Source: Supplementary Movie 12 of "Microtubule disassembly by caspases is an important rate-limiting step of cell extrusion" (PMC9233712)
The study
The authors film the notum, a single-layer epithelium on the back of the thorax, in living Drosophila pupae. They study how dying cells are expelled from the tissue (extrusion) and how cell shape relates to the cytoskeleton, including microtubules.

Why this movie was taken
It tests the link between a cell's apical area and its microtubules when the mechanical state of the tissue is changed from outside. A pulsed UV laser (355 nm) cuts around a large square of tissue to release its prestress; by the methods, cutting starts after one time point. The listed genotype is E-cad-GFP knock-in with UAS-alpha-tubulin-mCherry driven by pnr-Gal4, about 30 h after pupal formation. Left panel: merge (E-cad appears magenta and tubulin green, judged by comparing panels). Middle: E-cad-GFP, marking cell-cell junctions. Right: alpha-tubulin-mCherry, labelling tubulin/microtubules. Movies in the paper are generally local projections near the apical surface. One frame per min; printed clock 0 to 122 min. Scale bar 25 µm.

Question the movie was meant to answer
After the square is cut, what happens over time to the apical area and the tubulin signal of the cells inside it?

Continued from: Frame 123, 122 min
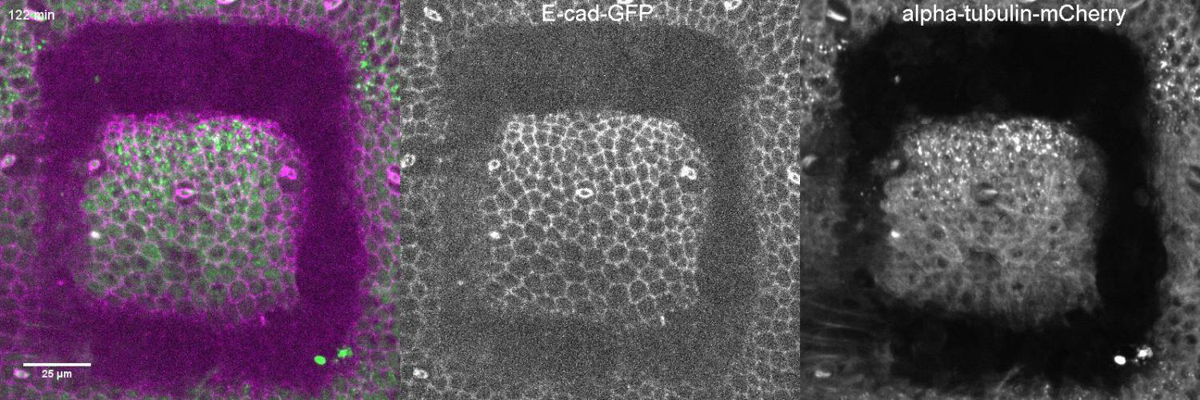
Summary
The notum is a coupled sheet: E-cadherin junctions transmit actomyosin tension between cells, so apical area depends on a cell's own contractility and on outside pull. At 0 min the sheet was intact, with microtubules as a mesh inside its cells. By 1 min the laser had isolated a square island within a damaged frame. Tissue outside recoiled outward by 2 to 2.5 µm by 4 min, showing prestress, but the island kept its area to within about 1 to 2%. Dim cells persisted in the frame along one flank, and their tubulin signal later rose, so that side may have been bleached rather than severed and could have restrained the island.

From about 5 min the island's cells shrank together, losing about 12% of apical area by 12–14 min. They then reopened, the small cells first and the large ones later, and were back at their starting area by 30–37 min, while surrounding epithelium advanced on the flanks. After a plateau to 53 min, a slow contraction through both core and rim removed about 18% of apical area by 122 min. Junctions stayed continuous and cell number showed no clear fall. The delay and slow pace suggest active contraction against drag or restraint, but no myosin is labelled.

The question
Apical area inside falls, recovers and falls again, and tubulin is not depleted with it. Between about 5 and 14 min the typical tracked cell lost 13% of its area while its mean tubulin changed by about 2%. As cells widened to 37 min, mean tubulin fell by about 10%, which bleaching or dilution could explain. From 53 to 122 min mean tubulin across the island fell by about 4%, against 9–12% in intact tissue outside the frame, so relative to bleaching its density held or rose slightly while area fell by about 18%. Shrinking the apical surface from outside is therefore not sufficient here to remove microtubules. Summed tubulin over each cell's smaller apical footprint does fall, as expected when a thin apical layer with constant density is sampled. The dramatic flank losses at 1 and 3 min were depth errors. One island is shown, the outer tissue used as a bleaching reference is itself deforming, and there is no uncut control.

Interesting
First, tubulin puncta remain concentrated in the smaller cells near one edge, and also occur outside the island. They could be microtubule-organising foci, as apical Patronin foci are proposed to be in the fly abdominal epithelium (PMC8335404), or aggregates of overexpressed tubulin. Their persistence is clear; their identity is not. Endogenous microtubule markers, EB1 imaging and depolymerisation would distinguish these.

Second, the central sensory organ's tubulin-poor surround shrinks steadily, to roughly a third of its first area, and its E-cad ring appears more open by 122 min. Its bright wedge dims only with the general fading and stays prominent against its neighbours. This may be bristle maturation or a change in sampled depth, and the cut may be irrelevant. Confidence is high for the change, low for its cause. Full z-stacks of uncut, age-matched organs would test it.

Third, closure advances on the flanks until about 45 min and then nearly stops, while the gap at the tubulin-rich edge widens from about 25 µm at 53 min to about 36 µm at 122 min as the island withdraws and the outer margin backs away. The island's own contraction may thus oppose closure; debris or matrix attachment could add to this. A faint E-cad-negative cell crawls through the frame from about 45 to 83 min, and tubulin-bright debris tumbles in another corner. Hemocytes clearing debris would fit, as in pupal wing wounds (PMC6101747), and a hemocyte marker would test it; myosin and actin imaging and a second cut at the margin would test the mechanics.

